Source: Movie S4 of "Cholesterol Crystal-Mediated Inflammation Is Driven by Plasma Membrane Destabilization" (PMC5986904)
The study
The authors examine how cholesterol crystals interact with the plasma membrane of mouse macrophages, using atomic force microscopy (AFM), live cells and isolated membrane vesicles.

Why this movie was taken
It is a comparison recording for the crystal-contact experiments. Giant plasma-membrane vesicles (GPMVs) were shed from biotin-labelled bone marrow-derived macrophages of GFP-transgenic mice and anchored to streptavidin-coated glass. GFP inside the vesicles is the only label (greyscale). A latex bead on an AFM cantilever is lowered onto one vesicle and held there at constant height. The first frame looks like a transmitted-light view of the cantilever (dark triangle) and has no clock; the last is a fluorescence image with a printed clock. Single panel; other, untouched fluorescent objects are in the field. The methods give imaging every 20 or 30 s for 2 h; the file has 62 frames and the last clock reads 01:59:00 (apparently h:min:s), so the frame spacing here is uncertain. Scale bar 10 µm.

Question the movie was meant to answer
Does the GFP fluorescence of a vesicle change during prolonged contact with a latex bead, and if so, when and how?

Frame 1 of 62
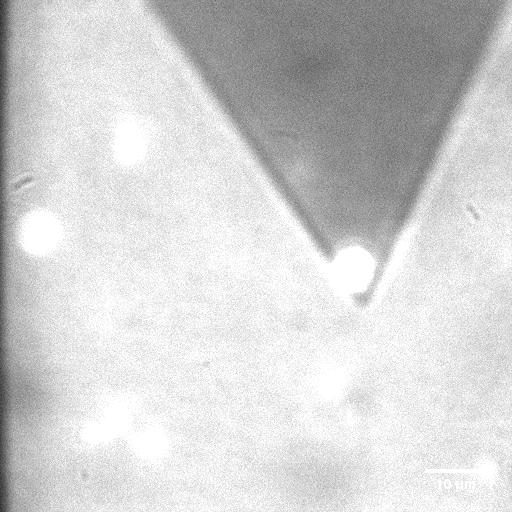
The system is a set of giant plasma-membrane vesicles, micrometre-scale blebs that macrophages shed with a portion of their cytosol. Each keeps the cell's lipids and many of its membrane proteins, but such vesicles generally lack an organised actin cortex and active metabolism, so they should not be able to engulf a particle or mount normal energy-dependent repair. The lipid bilayer alone holds in the GFP, a soluble protein of about 27 kDa that cannot cross intact membrane. Biotin-streptavidin links anchor the vesicles to the glass.

The experiment asks whether sustained pressing by a latex bead, a particle with no cholesterol crystal surface, breaches that barrier. A rupture or large pore should empty one vesicle quickly, a small leak would drain it gradually, and photobleaching should also dim the untouched vesicles.

At the start, the vesicle beneath the cantilever tip is probably intact and loaded: a compact, round, bright body about 8-9 µm across lies there, similar to an untouched one nearby. Other bright bodies are blurred or clustered, probably out of focus. Transmitted light and saturation hide modest differences in GFP, and this view cannot separate bead from vesicle or show whether they already touch, so it is not a fluorescence baseline.

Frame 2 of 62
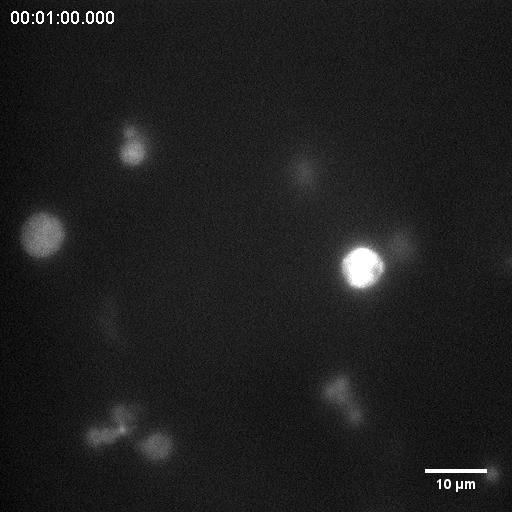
The vesicle at the cantilever tip still holds its GFP: at 1 min on the clock it is a round, sharply bounded, very bright disc, so its membrane has not ruptured or emptied. This is the first usable fluorescence view, and the change from the previous frame is mostly a switch of imaging mode, not a vesicle response.

The untouched vesicle of similar size is much dimmer, a difference hidden before. The target may have carried more cytosolic GFP from its parent cell, though light reflected by the cantilever or bead fluorescence could add signal. Its centre is saturated, so an early, modest loss would not show. Both discs measure about 7 µm, smaller than I estimated earlier.

The target lies 1–2 µm from its earlier apparent position while the untouched vesicle has hardly moved. The bead may have nudged it on its flexible anchors, but the cantilever's bright edge blurred its earlier outline. Contact itself remains invisible.

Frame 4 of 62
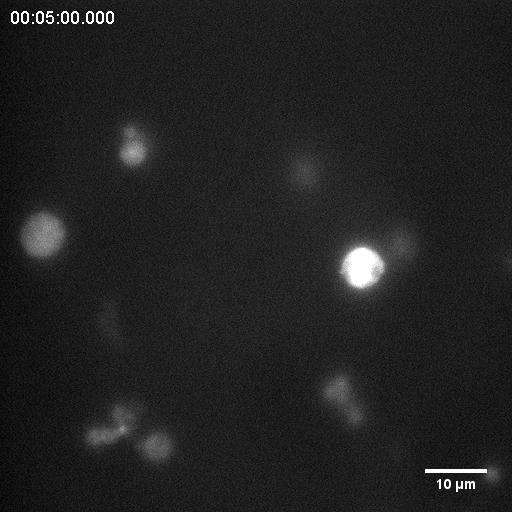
The pressed vesicle is still keeping its GFP in: from 1 to 5 min it stays round, about 7 µm across and just as bright, with no visible slow fade or sudden loss. By a rough estimate from free diffusion, one stable hole 30-50 nm wide would drain most of the GFP from a vesicle this size within several minutes to a quarter of an hour. Four quiet minutes therefore rule out a rupture or a much larger hole, but only begin to constrain a hole of that size. A smaller or briefly open defect could still be hidden by the saturated centre, and if the bead itself supplies much of this light, the argument weakens.

The vesicle has also stopped shifting, so any earlier nudge is not continuing, as expected with a probe held at constant height on an anchored vesicle. The untouched vesicles look equally unchanged, so bleaching is slight so far. The clock advances 2 min per frame, so any leak and reseal between frames could be missed.

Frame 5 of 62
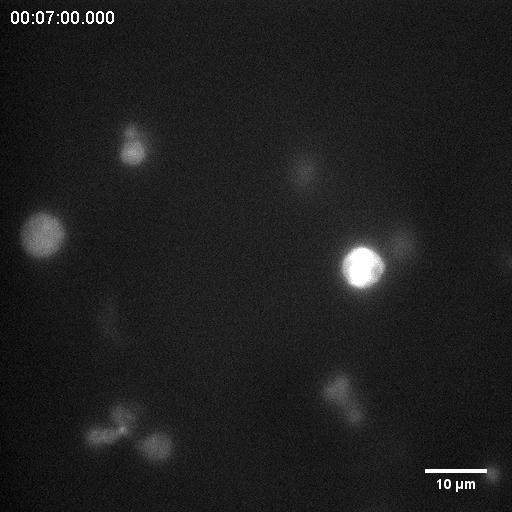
The pressed vesicle is still holding its GFP at 7 min. It keeps its round outline, its width of about 7 µm and its position, so this interval shows no rupture, deflation or slip from its anchors. The less bright margin is more informative than the saturated centre, because GFP loss should make the saturated area shrink inward. The margin looks slightly greyer on one side, but the change is too small to separate from frame-to-frame variation, and I would not call it a leak.

The untouched vesicles also keep their shape and nearly the same brightness, so bleaching remains slight. The simplest reading is that the bilayer tolerates the static load of the bead, probably by deforming a little rather than opening. Slow leakage through very small defects remains possible, as does a contribution of light from the bead.

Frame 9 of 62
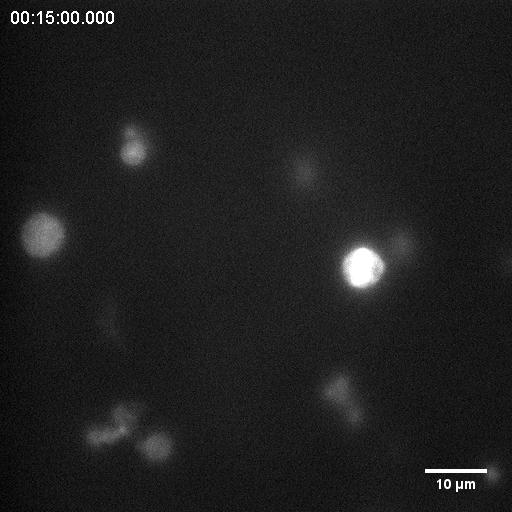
The pressed vesicle keeps its GFP through 15 min, with no rupture, step loss or visible slow drain. It stays round, about 7 µm wide and in place, and its saturated area has not clearly shrunk inward from the rim. The untouched vesicles and the clustered ones also hold their shape and nearly their brightness, so bleaching is still minor and is unlikely to be masking or mimicking a leak.

The greyer patch on one side of the pressed vesicle's margin recurs at each time point, so it looks like a stable feature rather than the frame-to-frame variation I suggested earlier. Free GFP would mix across a vesicle this size within seconds, so the patch cannot be lasting local depletion in one open compartment. It more likely marks a thinner region, an internal compartment that excludes GFP, or an optical effect of the bead. A small loss from the saturated centre would still go unseen.

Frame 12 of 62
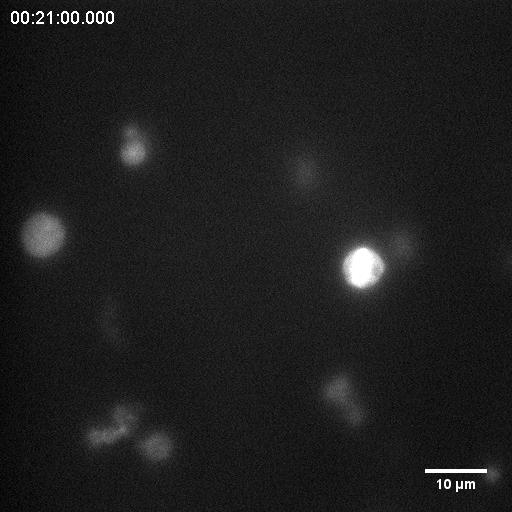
The pressed vesicle still keeps most of its GFP at 21 min, but its signal may be starting to decline slowly. The saturated core has narrowed a little since 15 min, and the greyer margin now shows on both flanks instead of mainly one. There is no sudden step, and the outline stays round, about 7 µm wide and in place, so the membrane has not ruptured or visibly collapsed.

Photobleaching is the simplest explanation, because several of the fainter untouched vesicles also look slightly dimmer, although the large untouched one has barely changed. Bleaching should remove a similar fraction of GFP from every vesicle, and near the saturation limit even a few per cent can expose the margin. A very slow leak under the bead could look the same. Telling them apart would need the pressed vesicle to fade proportionally faster than its neighbours, which saturation prevents me from judging here.

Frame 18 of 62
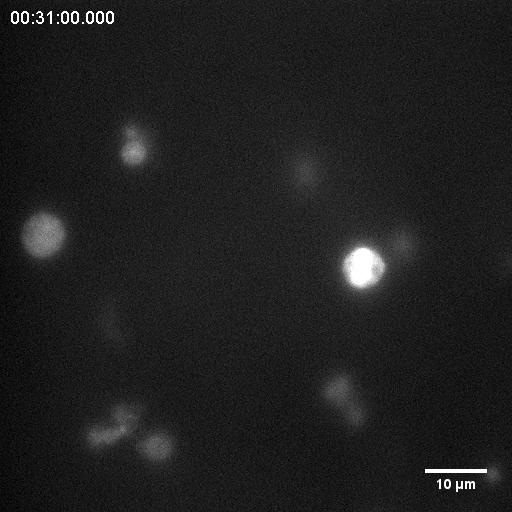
The pressed vesicle still retains most of its GFP at 31 min, with no rupture or sudden loss during these 10 min of static load. It stays round, about 7 µm wide and anchored in place. The less bright margin remains on both flanks, and the saturated core is at most slightly narrower than at 21 min, so any decline is very gradual and has not visibly accelerated.

That argues against a bead-induced defect that keeps growing, which should drain the vesicle faster with time. The large untouched vesicle is nearly unchanged and the fainter ones show no clear further loss, which weakens my earlier hint that they were dimming. Slight bleaching or a very small leak could still explain the pressed vesicle's exposed margin, because saturation hides its proportional loss. The simplest reading is a bilayer that deforms under the bead and stays sealed to GFP.

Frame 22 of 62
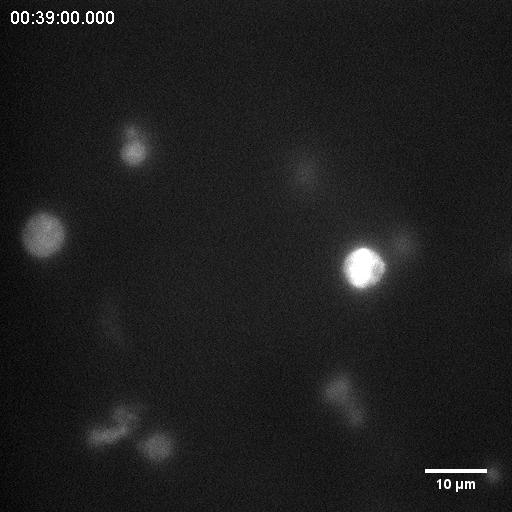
The pressed vesicle stays sealed to GFP through 39 min: it shows no rupture, step loss or rapid drain over these 8 min, and it remains round, about 7 µm wide and anchored in place. Its saturated core is slightly smaller than at 31 min, and the flank facing away from the greyer patch is about as bright as before, with small ups and downs between time points.

The large untouched vesicle is also a few per cent dimmer than at 31 min, and fainter ones have lost a similar amount. A change that touched and untouched vesicles share points to bleaching or to variation in the illumination, because a hole under the bead would drain only one of them. A slow decline therefore remains possible, but nothing ties it to the bead. The greyer patch on the opposite flank persists, which again fits a fixed structural or optical feature better than local GFP loss. A small loss within the saturated core still cannot be excluded.

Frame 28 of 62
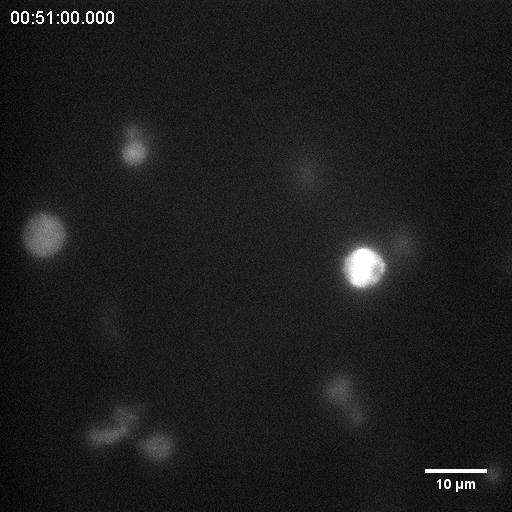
The pressed vesicle is still sealed to GFP at 51 min, with no rupture, step loss or steady drain over these 12 min. It remains round, about 7 µm wide and fixed in place, and its saturated core and the greyer patch on one flank look essentially as they did at 39 min.

This longer hold tightens the earlier limit. By a rough estimate, even one lasting pore 10–20 nm wide should by now have released much of the GFP, so any defect under the bead is probably smaller or short-lived. That assumes the bright disc is mainly vesicle GFP, and the saturation could still hide a partial loss.

The large untouched vesicle and the clusters keep nearly the same brightness, so bleaching remains slight. A faint, blurred object among them varies a little in outline, probably from noise or thermal motion of a loosely held body out of focus, with no sign of a directed change.

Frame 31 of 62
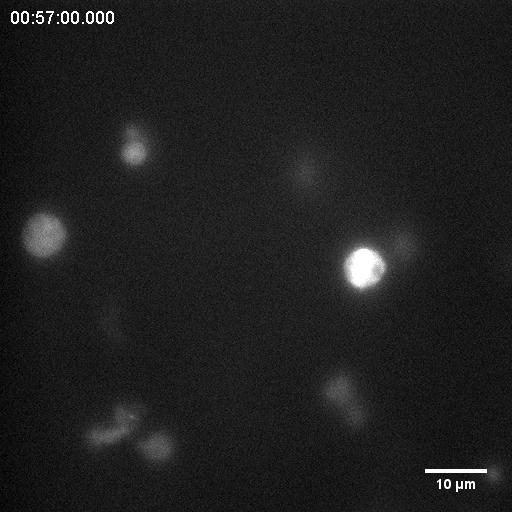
The pressed vesicle remains sealed to GFP at 57 min: these 6 min bring no rupture, step loss or progressive drain, and it stays round, about 7 µm wide and anchored in place. The edge of its saturated core varies slightly on the flank facing away from the greyer patch, but no more than it has between earlier time points, so I do not read this as leakage. The patch itself is still in the same place, as expected of a fixed structural or optical feature.

The untouched vesicles and clusters also keep their outlines and nearly their brightness. In other work, some vesicle preparations become permeable to large hydrophilic molecules. Here the neighbours' steady GFP suggests little spontaneous leakage, so they are a fair baseline for the pressed one. Nearly an hour of static load has therefore not visibly breached the bilayer, although a small loss could still be hidden by saturation.

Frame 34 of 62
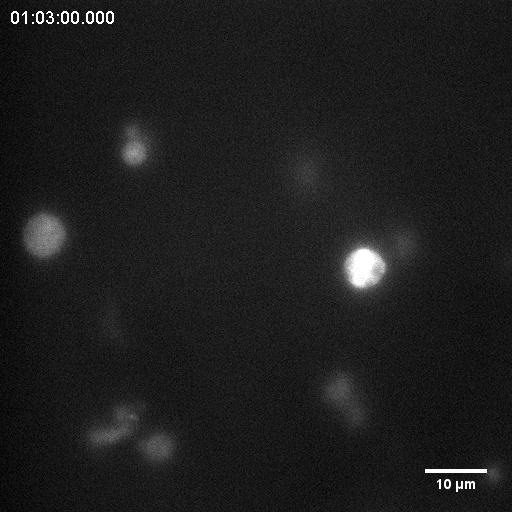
The pressed vesicle shows no clear response between 57 and 63 min. It stays round, about 7 µm wide and anchored, with no sudden GFP loss, so just over an hour of bead contact has not visibly ruptured its membrane. The margin of the saturated core is slightly greyer on both flanks, but that is within the variation seen earlier and does not establish a leak.

The greyer patch keeps its place and looks rounded, with a brighter rim on its outer side. This shape slightly favours a small internal compartment holding less GFP, perhaps an enclosed vesicle or trapped organelle, though an optical effect of the bead remains possible.

The untouched vesicles keep their shapes and nearly their brightness, so neither bleaching nor spontaneous leakage is pronounced. A modest loss inside the saturated core could still be hidden.

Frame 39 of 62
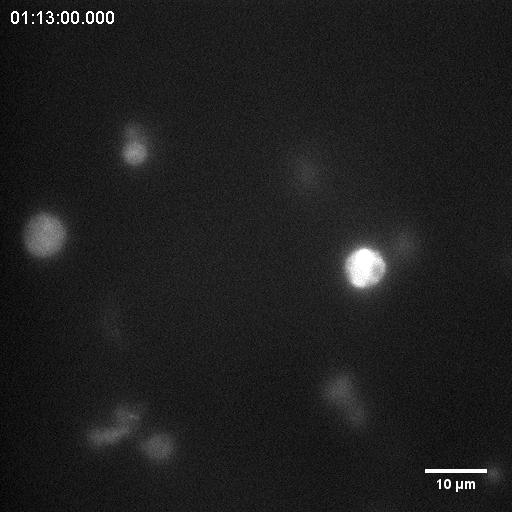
The pressed vesicle keeps most of its GFP between 63 and 73 min, but its signal slips a little: the saturated core shrinks by about a quarter, mostly at the end nearest the cantilever apex, where light has dropped just below saturation. The core refilled and narrowed at time points between, so part of this is fluctuation. There is no step loss, and the outline stays round, about 7 µm wide and in place.

The loss itself is small. Light just outside the saturated disc, which is not clipped, falls by only about 4%, the large untouched vesicle by about 2%, and some fainter bodies also dim. Slow bleaching with some focus drift can explain this, and a very small leak would look the same, but a hole that drains the vesicle would not.

I earlier called this a static load, but holding the bead at constant height does not fix the force. The force could relax as the vesicle deforms or loses a little water, or change with instrument drift. Continued sealing therefore shows tolerance of prolonged contact, not necessarily of constant force.

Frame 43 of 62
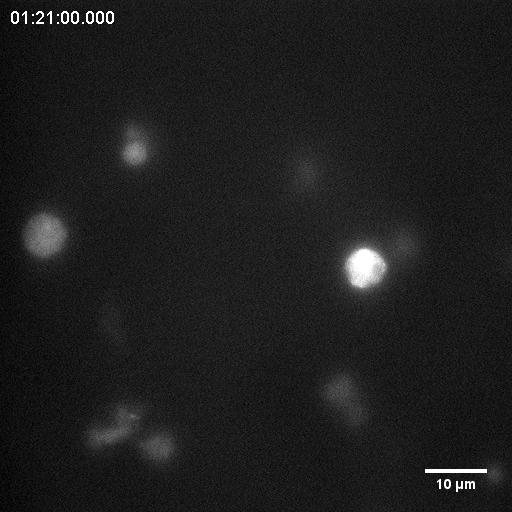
The pressed vesicle shows no clear response between 73 and 81 min. It keeps its GFP, its round outline of about 7 µm and its anchored position, with no step loss or progressive drain, so its membrane has still not visibly ruptured after 80 min.

The grey patch is less sharply set off from the bright core at 81 min than at 73 min, but its contrast has also varied between neighbouring time points. Small shifts in focus or in the position of an internal body could probably cause this, so it does not show GFP entering a compartment or leaving the vesicle.

The untouched vesicles keep their outlines and nearly their brightness, so bleaching and spontaneous leakage remain slight. A partial loss hidden by the saturated core is still possible.

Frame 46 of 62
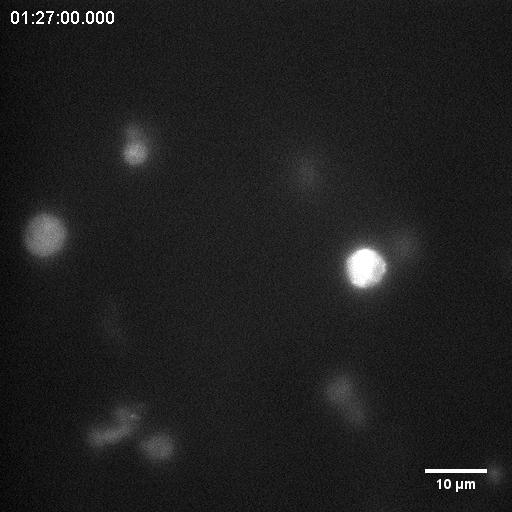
The pressed vesicle shows no clear response between 81 and 87 min. It keeps its GFP, its round outline of about 7 µm and its anchored position, and its saturated core is broader than at 81 min, so there is no sign of rupture or of a leak beginning late in the contact.

The margin opposite the grey patch looks marginally fuller at 87 min. A detached vesicle probably cannot make enough new GFP to replace any that escaped, and water loss would concentrate GFP only if the vesicle shrank, which it does not visibly do. The large untouched vesicle and the background brighten by about 4% at the same time, so slightly stronger illumination is the likelier cause. The earlier flickers of this margin probably share that cause, since the pressed and untouched vesicles tend to rise and fall together. The patch stays in place.

Apart from this shared brightening, the untouched vesicles are essentially unchanged, so bleaching remains slight. A modest loss within the saturated core could still go unseen.

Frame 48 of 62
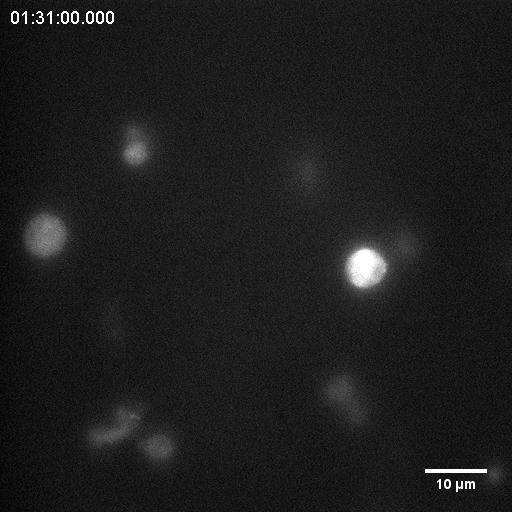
The pressed vesicle shows no response of its own between 87 and 91 min. It keeps its GFP, its round outline of about 7 µm and its anchored position, so its membrane has still not visibly ruptured under the bead.

The saturated core is narrower at 91 min, with more grey along the margins toward the cantilever apex. This undoes the fuller margin seen at 87 min, which supports reading that change as a fluctuation rather than a gain of GFP. The large untouched vesicle and a smaller pair dim by about 7-9% over the same 4 min, and the background darkens too, so weaker illumination accounts for the narrowing without any leak. The grey patch stays in place.

The large untouched vesicle also keeps its size. A partial loss within the saturated core could still be hidden, but it would have to be small beside this shared fluctuation.

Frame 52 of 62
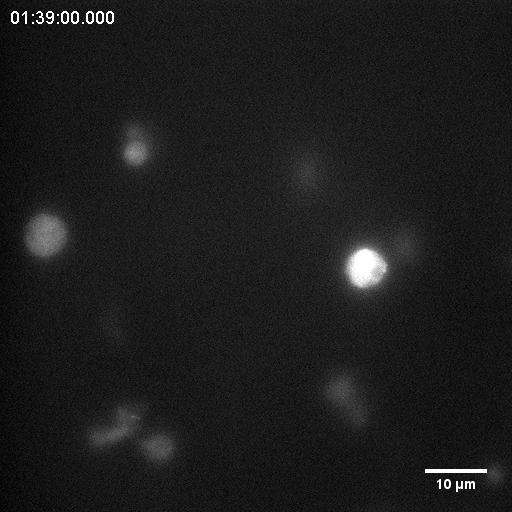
The pressed vesicle shows no clear response between 91 and 99 min. It keeps its GFP, its round outline of about 7 µm and its anchored position, with no step loss or progressive drain, so its membrane has still not visibly ruptured.

The narrowing of the saturated core at 91 min did not continue: the core is somewhat broader again by 99 min, and the grey patch and both flanks are slightly brighter. A sustained leak would not reverse in this way. The large untouched vesicle also recovers by about 2%, so the narrowing was probably a passing dip in illumination, perhaps with a small focus change. The grey patch stays on the same flank.

The untouched vesicles keep their outlines and nearly their brightness, so bleaching and spontaneous leakage remain slight. A modest loss within the saturated core could still be hidden.

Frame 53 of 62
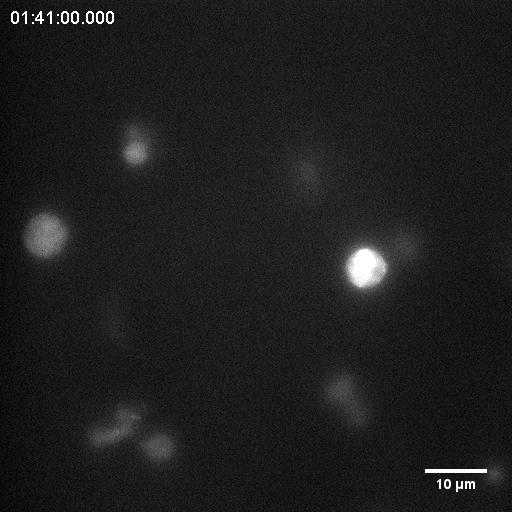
The pressed vesicle shows no clear response between 99 and 101 min. It keeps its GFP, its round outline of about 7 µm and its anchored position, with no step loss, so its membrane has still not visibly ruptured.

Its saturated core has nearly the same area, if anything slightly fuller toward the cantilever apex. The untouched bodies hint at why: the large vesicle is about 3% brighter at the same width, its edge may be marginally softer, and the fainter bodies also stand out slightly more. Bodies that the bead does not touch would not change together because of an event under it, so a small rise in illumination, possibly with a slight focus shift, is the likelier reason. These differences are near the noise, and a modest GFP loss within the saturated core could still be hidden.

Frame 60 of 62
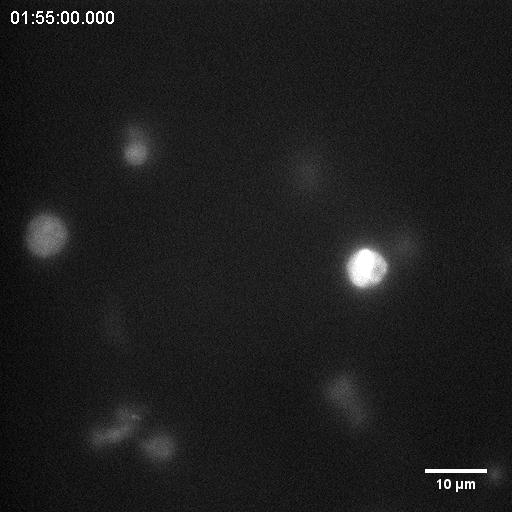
The pressed vesicle still holds most of its GFP at 115 min: it has not ruptured, lost GFP in one step or left its anchors, and it remains about 7 µm wide. Its saturated core is narrower than at 101 min, with grey on both flanks.

The untouched bodies argue against a leak as the cause. Unsaturated light around the pressed vesicle has fallen by only a few per cent over these 14 min, while the large untouched vesicle is about 7% dimmer and the smaller ones about 10%. A vesicle leaking under the bead should lose proportionally more than its neighbours, not less, so shared bleaching or weaker illumination explains the narrowing, perhaps with some focus drift.

The grey patch now looks like a rounded lobe about 3 µm across, with a brighter rim and shallow notches where it meets the core. This favours a separate membrane-bounded compartment, or a smaller vesicle attached to the main one, over local loss of freely mixing GFP. It was probably there all along and has become easier to resolve, though bead optics could still contribute.

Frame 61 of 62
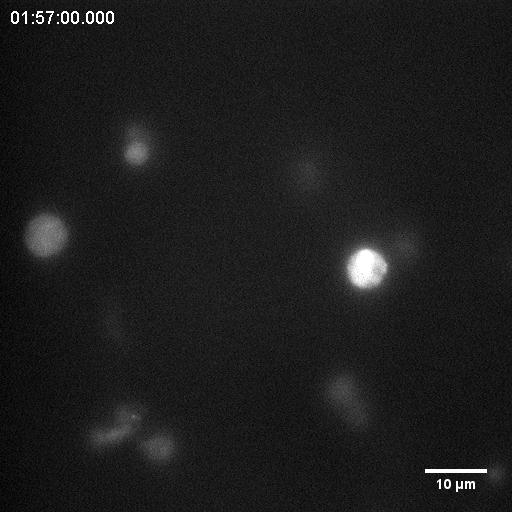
The pressed vesicle still holds most of its GFP at 117 min, and the 2 min since the last view bring no rupture, step loss or shrinkage. It stays about 7 µm wide and anchored. The lower part of its core has slipped just below saturation, while the notches beside the grey lobe have softened, so the outline looks rounder. A leak would lower the freely mixing GFP everywhere, and would not by itself fill in these notches. A small change in focus, or in how the vesicle and its contents sit under the bead, is therefore the likelier cause, though slight bleaching or a very small leak could add to the dimming.

The quick loss of the lobed outline weakens my earlier suggestion of a smaller vesicle attached to the main one. A movable internal compartment or bead optics remain possible.

The untouched vesicles keep their shapes and nearly their brightness, so bleaching over this interval is slight.

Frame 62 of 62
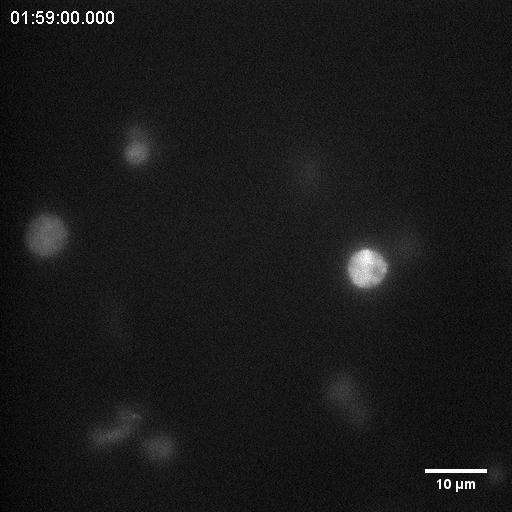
The pressed vesicle ends the recording still loaded with GFP, and its visible dimming between 117 and 119 min is probably not a leak. The whole field dims in this step: the unsaturated parts of the pressed vesicle lose about 23% of their light, the large untouched vesicle about 22%, the fainter bodies about 20%, and the background darkens too. A hole under the bead would drain one vesicle and leave its neighbours alone, and bleaching would not act so suddenly, so weaker excitation or a shorter exposure is the likeliest cause.

The lower light makes this the first view in which the interior is not clipped. The vesicle is round, about 7 µm wide, anchored and about twice as bright as the large untouched one, and scaling its interior up by the shared loss brings it back close to the level just before. The grey patch keeps its place within an otherwise fairly even interior, so freely mixing GFP still fills the rest.

Over two hours, the vesicle therefore shows no rupture, stepwise emptying or dimming that its untouched neighbours do not share. A loss of a few per cent would not be detected, and light from the bead is not excluded.

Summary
Giant plasma-membrane vesicles are macrophage blebs whose lipid bilayer holds in cytosolic GFP. They generally lack an actin cortex and active metabolism, so bilayer integrity probably governs retention here. A lasting pore should drain the pressed vesicle faster than its neighbours. The vesicle at the cantilever tip is loaded and very bright at 1 min. It then stays round, about 7 µm wide and anchored through 119 min, without rupture, deflation or stepwise emptying. Its saturated core shrinks gradually, with reversible flickers, to a little over half its starting area by 117 min. The underlying loss is modest: unsaturated light around the vesicle falls by about 15%, between the roughly 10% lost by the large untouched vesicle and the roughly 20% lost by fainter untouched bodies. Shared slow bleaching, with some focus drift, is the simplest explanation. The flickers tend to follow the brightness of the untouched vesicle, so they probably come largely from the illumination. Between 117 and 119 min pressed and untouched vesicles all lose about 20-23% together and the background darkens, so this late drop is a change in excitation or exposure rather than a leak.

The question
In this one vesicle, GFP fluorescence shows no change that can be tied to contact with the bead over nearly two hours. Frames 2, 12, 34 and 48 (1, 21, 63 and 91 min) show continued retention, with only the slow fade that neighbours share. The sharp dimming from frame 61 to frame 62 affects the whole field. In the paper's companion recording with a cholesterol crystal on the cantilever, the touched vesicle loses most of its signal within about half a minute to a minute, near 13-14 min on its clock, while its neighbours keep theirs. Nothing like that happens here, nor in the empty-tip and silica recordings. Limits remain: one vesicle, contact that is not directly visible, possible light from the bead, and saturation that hides a loss of a few per cent until the last frame.

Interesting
First, a rounded grey patch persists on one flank of the pressed vesicle from 1 min to 119 min. Since GFP should mix within seconds, it may be an enclosed compartment or trapped organelle. Confidence is high that it is stable, low in its identity, because bead optics could produce it. Confocal stacks with membrane and organelle dyes, before and after lifting the bead, would test this.

Second, the pressed vesicle is about twice as bright as an untouched vesicle of similar size, even in the unsaturated last frame. Vesicles may inherit different GFP concentrations, or some may leak before recording. In the crystal recording an untouched vesicle is as bright as the touched one, so the probe is not needed to explain such brightness. Confidence is high in the difference, low in its cause. Bead-only controls and a size-graded dextran uptake assay would help.

Third, one untouched cluster looks beaded early and smoother by 63 min. Its small vesicles may have rearranged or fused, but a spot in the same cluster sharpens as the bright junction between its arms fades, which favours slow focus drift, so confidence in a real change is low. Two-colour membrane labelling and lipid mixing would distinguish these.

